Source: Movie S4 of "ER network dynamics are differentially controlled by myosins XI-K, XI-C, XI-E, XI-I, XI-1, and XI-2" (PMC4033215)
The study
The authors transiently express motor-less tail domains of different class XI myosins, intended as dominant-negative inhibitors, in tobacco leaf epidermal cells, and use persistency mapping to measure the less-moving parts of the ER network.

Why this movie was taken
It is the XI-I tail example in a set that includes a control cell with the ER marker alone. The panel label "XII" is read as XI-I. Green is GFP-HDEL, the ER marker, in the outermost cortex of a pavement cell; the mRFP-tagged tail is not shown. Four panels, left to right: Original, Tubules, Cisternae, Punctae. Magenta is a computed overlay, not a second dye: it marks elements of each class persisting more than 23 s (cisternae above and punctae below 0.3 µm²). The opening frame shows the magenta masks alone; the last shows them over the ER. Confocal recordings in the study were 50 frames in 80 s; no clock is printed, and the file's extra or repeated frames make exact timing unsure. Scale bar 10 µm.

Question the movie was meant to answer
How does the ER network look and move over time in a cell expressing the XI-I tail, and which parts, if any, stay in place?

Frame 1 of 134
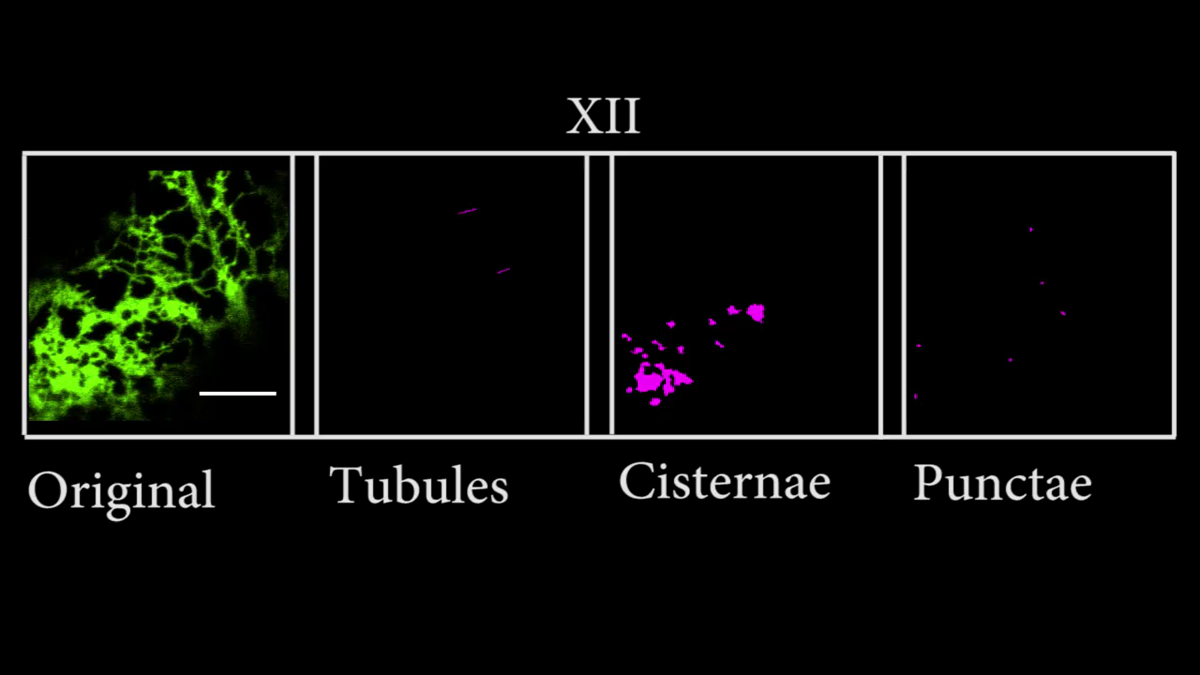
The cortical ER of this leaf pavement cell is one continuous membrane system, pressed into a thin layer of cytoplasm between the vacuole and the plasma membrane, and GFP-HDEL fills its lumen. Narrow tubules joined at three-way junctions enclose polygons of cytoplasm, while flatter cisternae form sheets. In plant cells generally, class XI myosins walking along actin drive much of the remodelling: tubules extend, slide and fuse, and sheets convert to tubules, while some points stay fixed, probably where the ER is anchored to the plasma membrane. A motor-less XI-I tail should compete with the native myosin for its cargo or partners, so the test is whether more of the network stops moving.

At the start the ER is intact and of mixed form. One end of the cell region holds dense, sheet-like ER pierced by small gaps, and the other an open mesh of tubules. The persistency masks, which summarise the recording rather than this instant, mark just two short tubule segments and six scattered punctae, but many cisternal patches, the largest within the dense region. Long-lived ER here is therefore mostly sheet. Whether the tail caused this cannot be judged without the control, and one frame shows no movement.

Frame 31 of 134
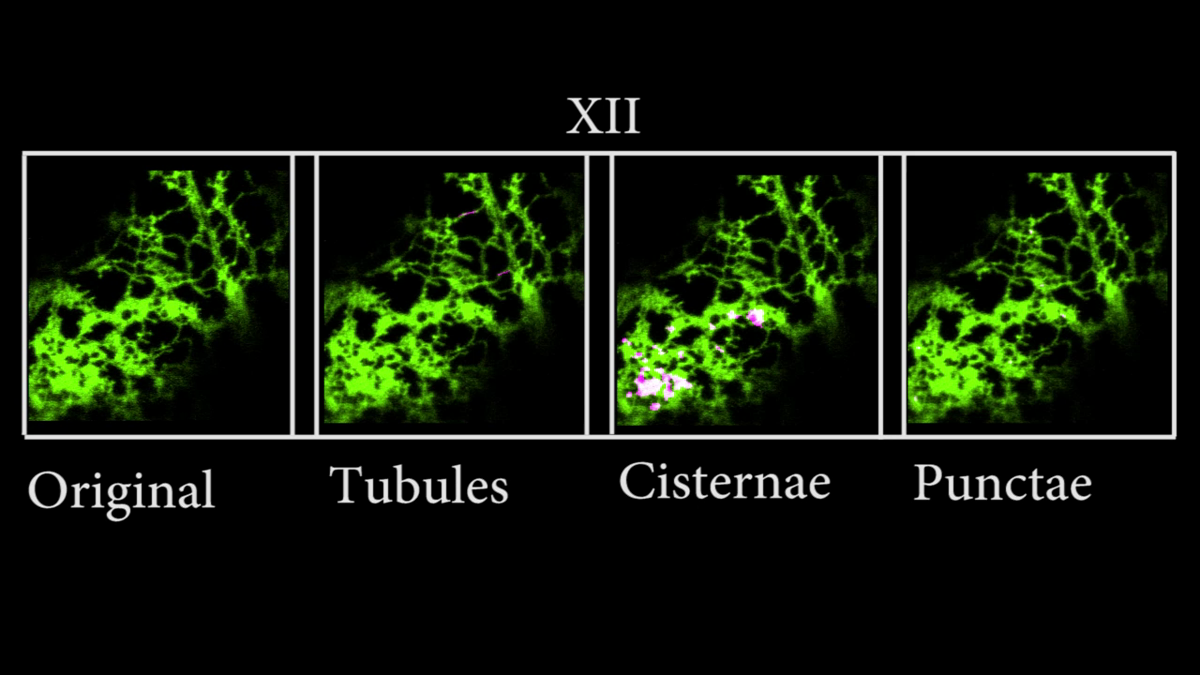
The cortical ER has not yet been seen to move. The network here is the same one as in the opening frame, down to its gaps and free-ended tubules, because the recording is held on its first image, so this interval says nothing about remodelling or about the tail. What is new is that the persistence masks now lie over the ER.

The persistent cisternae fall within the sheet regions but cover only part of them, so sheet-like form alone does not make ER long-lived. Roughly a tenth of the area of the two largest patches lies over weaker GFP-HDEL, as expected if an element outlasts 23 s without filling the whole recording. The two persistent tubule segments are short stretches of longer tubules, one bridging the mesh to a thick strand, the other close to a strand. The six persistent punctae sit on well-filled ER, one of them in the mesh about 1.6 µm from the end of the bridging tubule. Any of these may be held by nearby anchors, but no anchor is labelled.

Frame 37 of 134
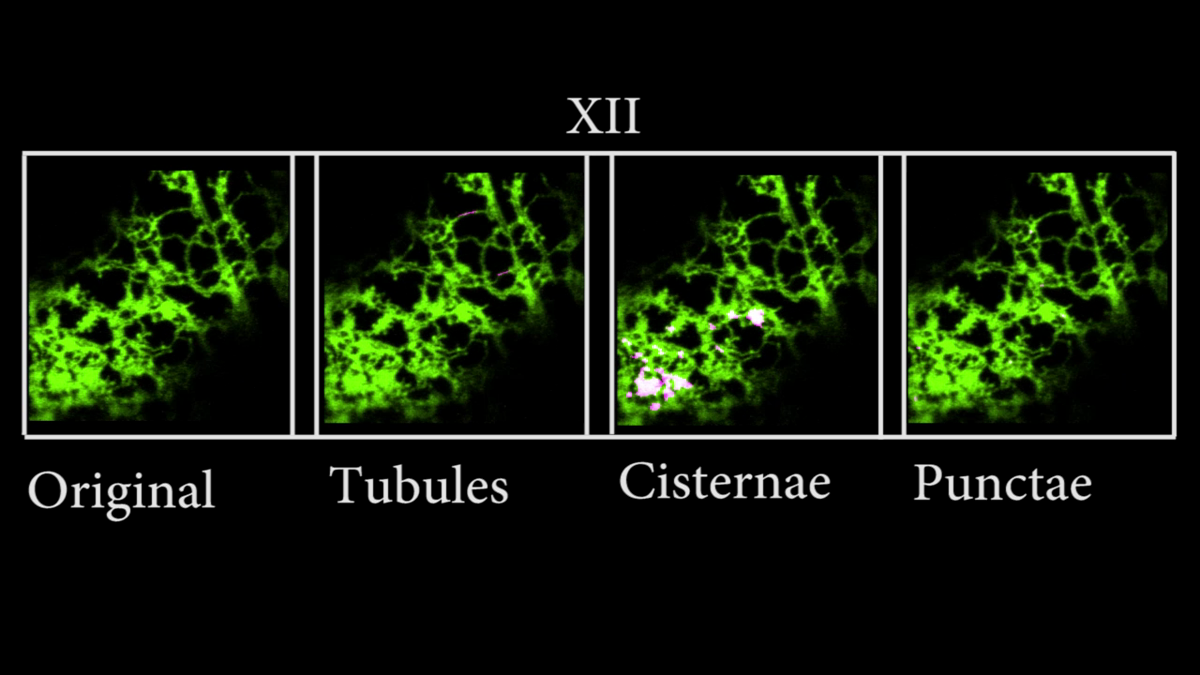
The cortical ER now starts to remodel, and does so quickly while some parts hold: the interval spans only three new images, probably about 5 s. In the open mesh, a ladder of short, closely spaced tubules gives way stepwise to fewer, rounder polygons. One finger-like tubule meets its neighbour, briefly closes a polygon, then disappears, probably as tubules slide along one another and fuse. The dense ER at the foot of the thick strand loosens from a compact spot into a perforated patch. It loses no overall GFP-HDEL signal, so its contents spread locally rather than leave.

The tubule bridging mesh and strand goes from nearly straight to bowed, yet stays attached at both ends. Its persistent middle stretch keeps to the same line within about 0.15 µm while the ends bend, which fits a flexible tubule held at or near that stretch, though an anchor is only inferred. In the dense region, gaps change shape around the largest persistent cisterna, which remains filled with ER. Persistence here is therefore local: the tail has not stopped remodelling, and whether it slows it needs the control.

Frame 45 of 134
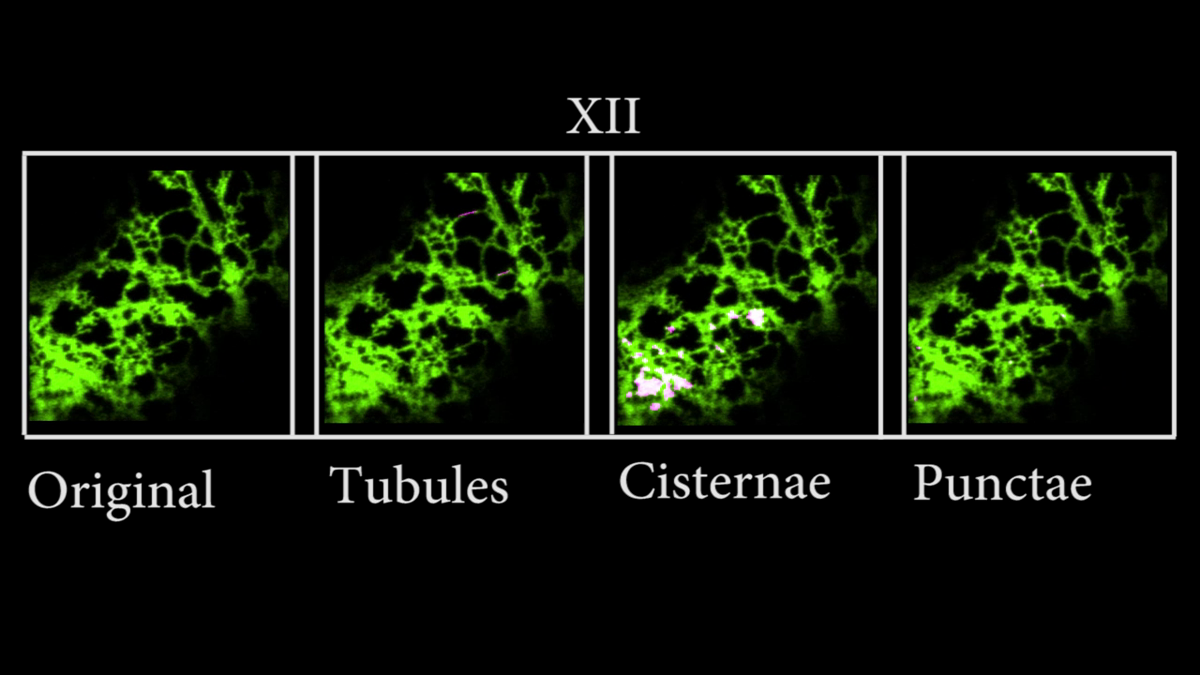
The cortical ER is now gaining sheet in places while it keeps reshaping tubules. At the foot of the thick strand, the loosened ER condenses into a compact bright patch over several frames. The total GFP-HDEL signal there hardly changes, so this is mainly local rearrangement, such as closing of small gaps, rather than a large inflow along the strand. In the dense region, many gaps around the largest persistent cisterna narrow or close. The central sheets join into a more continuous, perforated band that includes the second large persistent patch. Between this band and the mesh, a thick connection thins to a slanting tubule and the gap beside it rounds up, as expected of membrane under tension.

The bridging tubule stays attached at both ends, and the other persistent tubule segment also holds its position beside the growing patch. Persistent cisternae thus look like stable cores with mobile edges. Residual actin-myosin activity is a likely driver, but neither motors nor tail are visible here.

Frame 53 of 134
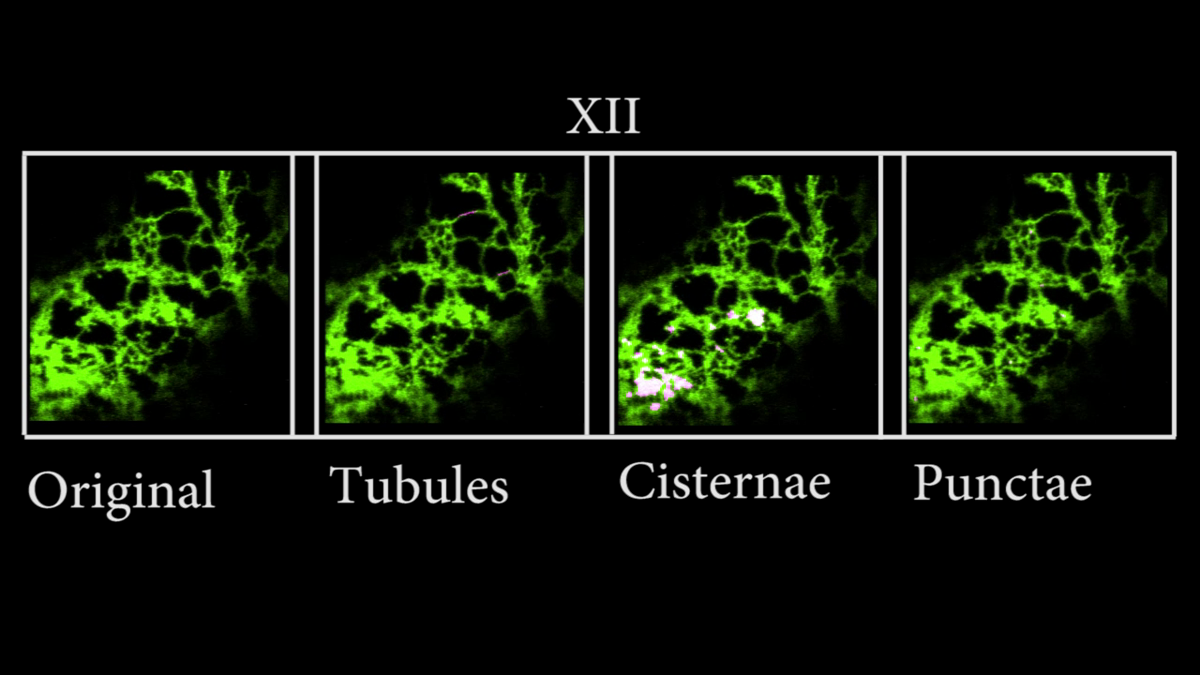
The cortical ER reverses some of its recent sheet gain while its stable cores hold. The compact patch at the foot of the thick strand first stays bright, then shrinks and loosens, leaving a small rounded polygon beside it. One arm of the strand also thins, so membrane or luminal GFP-HDEL probably moved on or left the focal plane. This patch was therefore a passing accumulation, unlike the persistent cisternae.

Between the central band and the mesh, the slanting tubule gives way to a thicker, upright connection with small gaps, probably as tubules slide together and fuse. Large polygons beside and below the band become rounder and clearer, consistent with membrane tension shortening their edges. ER fades at the lower margin, where a focus change is equally likely.

ER still fills the two largest persistent cisternae, and the bridging tubule remains attached at both ends. Remodelling continues around these holds, so the tail has not abolished it.

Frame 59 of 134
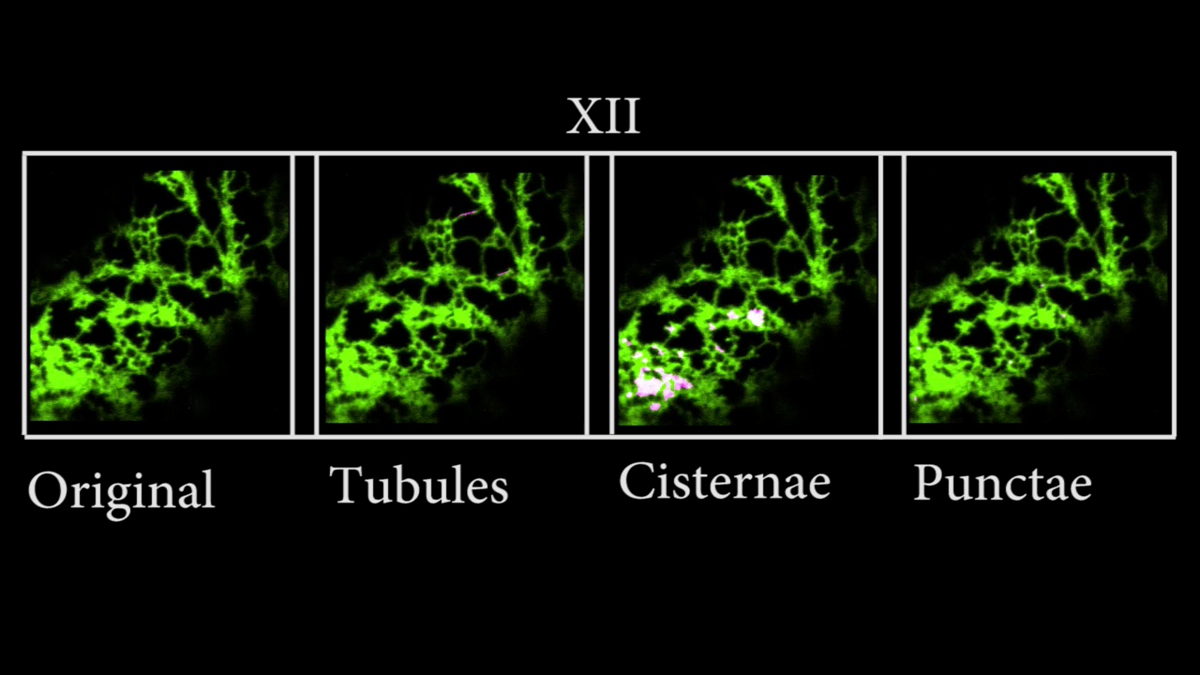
The cortical ER shifts membrane back into the central band while sheet pulls away from one of its stable cores. The band's sheet thickens toward the dense region, and the large polygon above it flattens, probably because sheet edges spread into the open cytoplasm. Nearby, a peninsula of sheet thins to stalks, leaving a small star-shaped island hung on fine tubules across open cytoplasm. That island is one of the persistent cisternae, so the hold outlasts the loss of the sheet around it. Below the band, irregular perforated ER becomes a chain of small, clear polygons. The foot of the thick strand brightens again, supporting the idea that GFP-HDEL-filled membrane comes and goes there, though focus could contribute.

The bridging tubule straightens from its earlier bow without detaching. Its middle stays on the same line and only the strand end shifts, so the bow reflects changes at that end. ER still fills the two largest persistent cisternae while gaps nearby change shape. Residual motors, tension or cytoplasmic flow could all drive this; the movie cannot separate them.

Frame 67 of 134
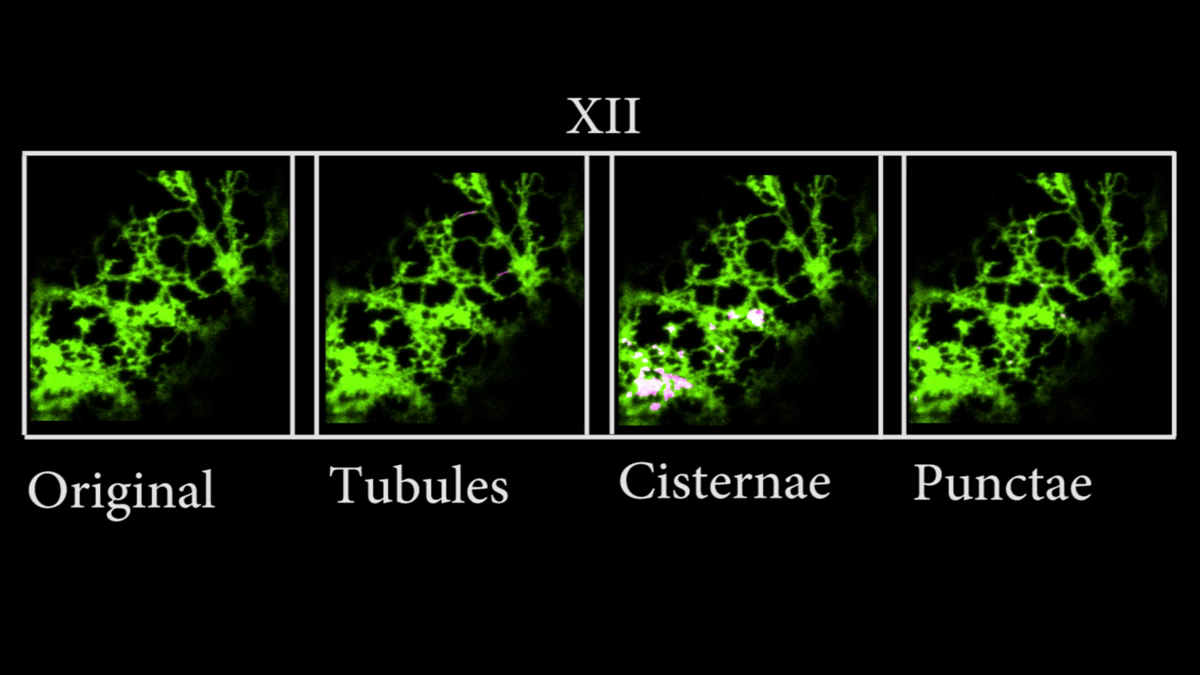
The cortical ER sends a wave of membrane along the inner arm of the thick strand while tubules below the central band fill in. The arm first thickens, then clears at its upper end as a bulge appears at a branch point about 4–5 µm lower, two or three new images later, so roughly 1–1.5 µm/s at the study's usual rate. That is near the speed reported for actin- and myosin-driven bulk flow of plant ER, up to 1.35 µm/s (PMC7094074), so transport persisting despite the tail is a likely driver, though luminal GFP-HDEL alone could also move this way. The compact patch at the strand's foot grows as well, but it had begun to brighten before the wave and the bulge stays at the branch point, so the wave can explain only part of it.

Between mesh and central band, thick ER loosens into slender tubules around more polygons. Below the band, the chain of polygons becomes a denser, perforated column reaching up to it, partly reversing the earlier opening; both conversions therefore run at once, close together.

The bridging tubule bends slightly but spans the same gap, and ER still fills the two largest persistent cisternae. The local holds survive nearby flow.

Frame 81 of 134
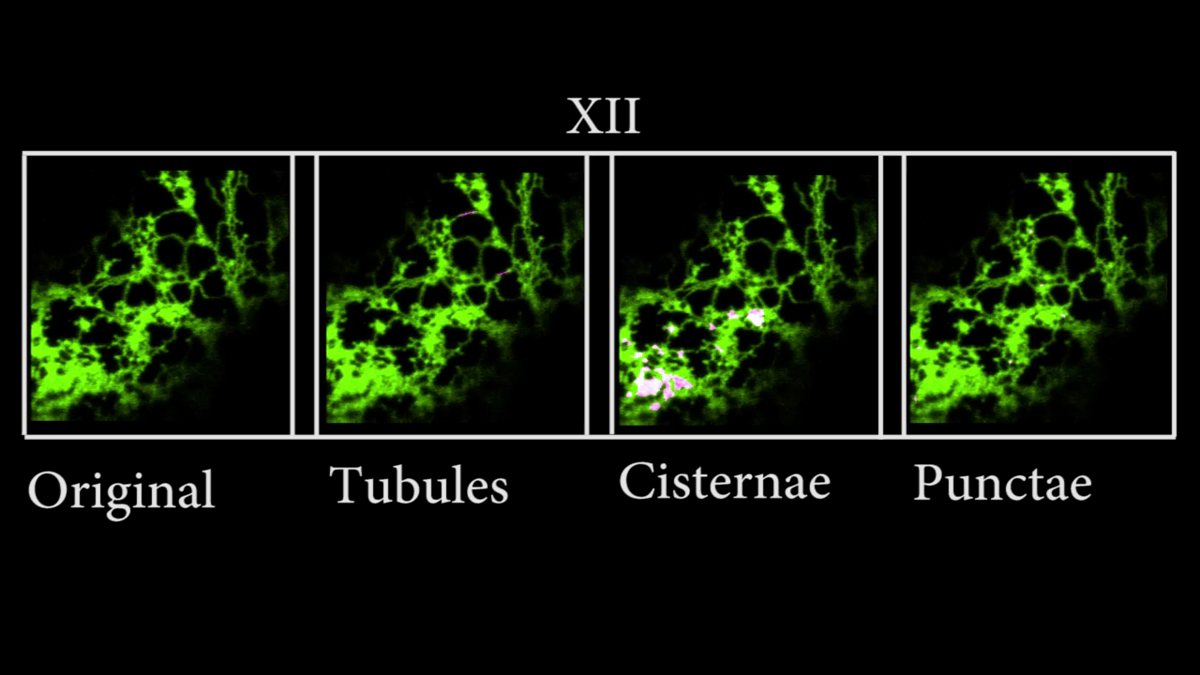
The cortical ER disperses the patch at the foot of the thick strand, far more completely than the earlier dip. The patch first stretches along the strand, then loosens into perforated ER, and finally leaves slender tubules around a small rounded polygon. Meanwhile the strand's outer arm becomes a narrow, ladder-like lattice, and ER near the top of the inner arm swells. Membrane or luminal GFP-HDEL has probably redistributed along the strand, perhaps by residual actin-myosin transport, although no single bolus can be followed between the two arms and some may have left focus.

The central band also loses much of its sheet on the side toward the dense region, where gaps open and merge. The column below the band fills in early in the interval, then returns near its starting coverage, so it does not store what the patch and band lose.

The bridging tubule still spans its gap, arching and relaxing as its strand end shifts. The other persistent tubule segment remains although the neighbouring patch has gone, so its stability does not depend on that mass of ER. Both large persistent cisternae stay filled.

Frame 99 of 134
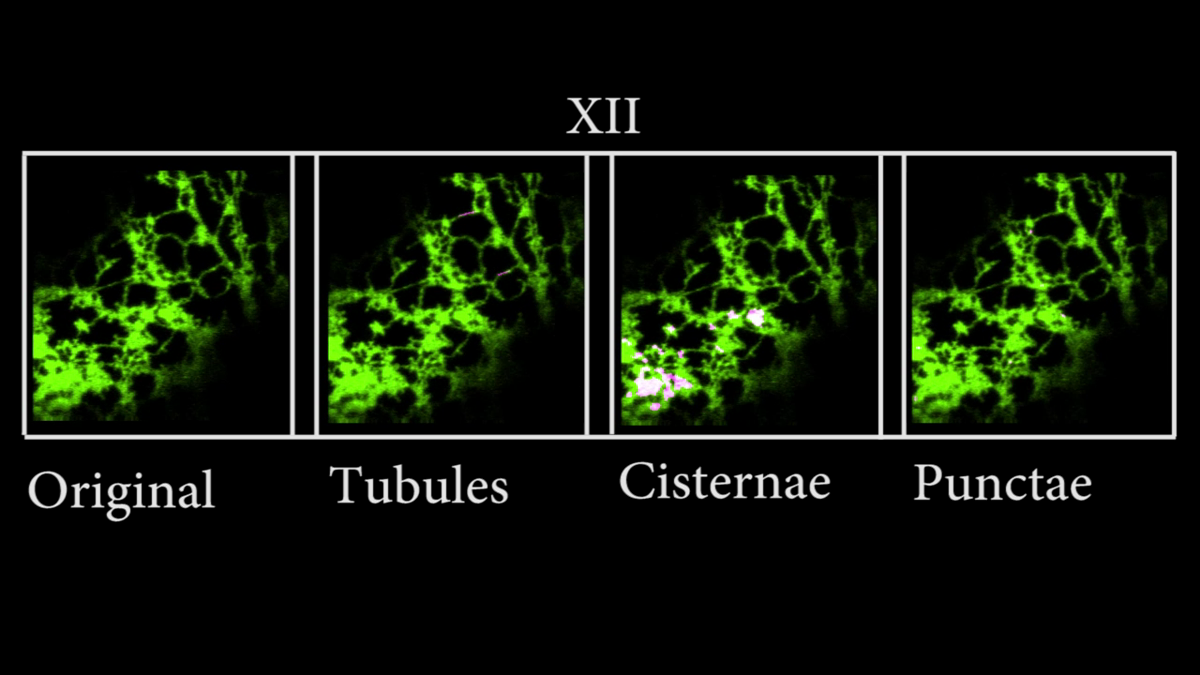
The cortical ER moves the swelling near the top of the strand's inner arm downward. The swelling elongates, a smooth, straight cable reaches the strand's foot, and the upper end thins around a small rounded polygon already present there. As the top empties, a bulge builds at the branch point halfway down the arm, and only blurred ER remains at the foot. That order favours membrane or GFP-HDEL moving along the arm and stopping at the branch, perhaps drawn along actin by residual myosin activity. A tubule already linking the two arms shifts its inner attachment up to this branch and later straightens as its outer end climbs the outer arm.

The connection between band and mesh thickens, while the column below the band keeps about the same coverage. At the mesh's other side, a small sheet drains, leaving a branched tubule on a slender stem whose base then fades.

The bridging tubule still spans its gap, although the arm it joins has been reshaped. Both large persistent cisternae stay filled, so local stability again coexists with active remodelling.

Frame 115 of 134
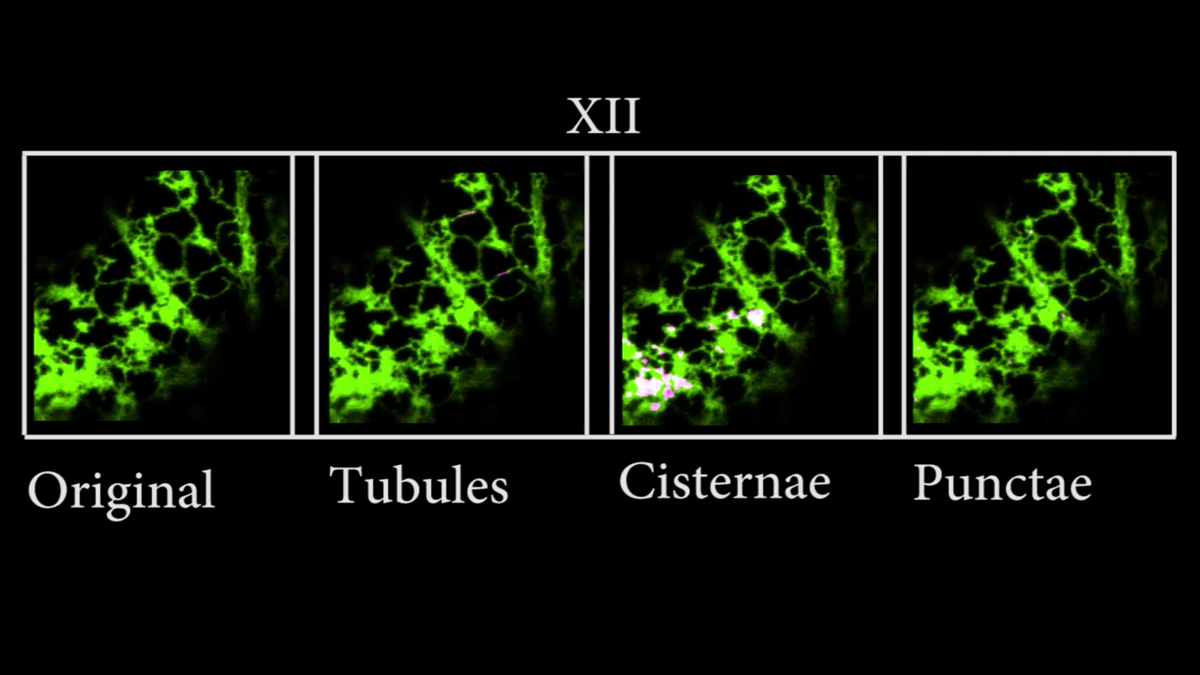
The cortical ER shifts weight from the strand's inner arm to its outer arm. The inner arm's smooth lower cable thins to a slender tubule, leaving a small triangular sheet at its upper junction, while the outer arm's ragged lattice later consolidates into a straight cable. Membrane may pass between the arms, but bundling of nearby tubules along actin, or ER entering focus, could also thicken the outer arm.

A new tubule grows from beside the triangular sheet. Its free end crosses about 2 µm of open cytoplasm, meets the opposite tubule in the next image and divides the polygon in two. The crossbar then swings and is gone a few images later, by retraction or by sliding into a neighbour. Such growth implies a pulling force, plausibly residual myosin activity.

The open mesh closes many of its small loops and joins the central band as one slanting, perforated strand, while the column below the band gathers into a rounded sheet. Tubule sliding and fusion probably drive this.

The bridging tubule still spans its gap, and the other persistent segment stays put although the cable beside its far end has gone, consistent with local holds. ER still fills both large persistent cisternae.

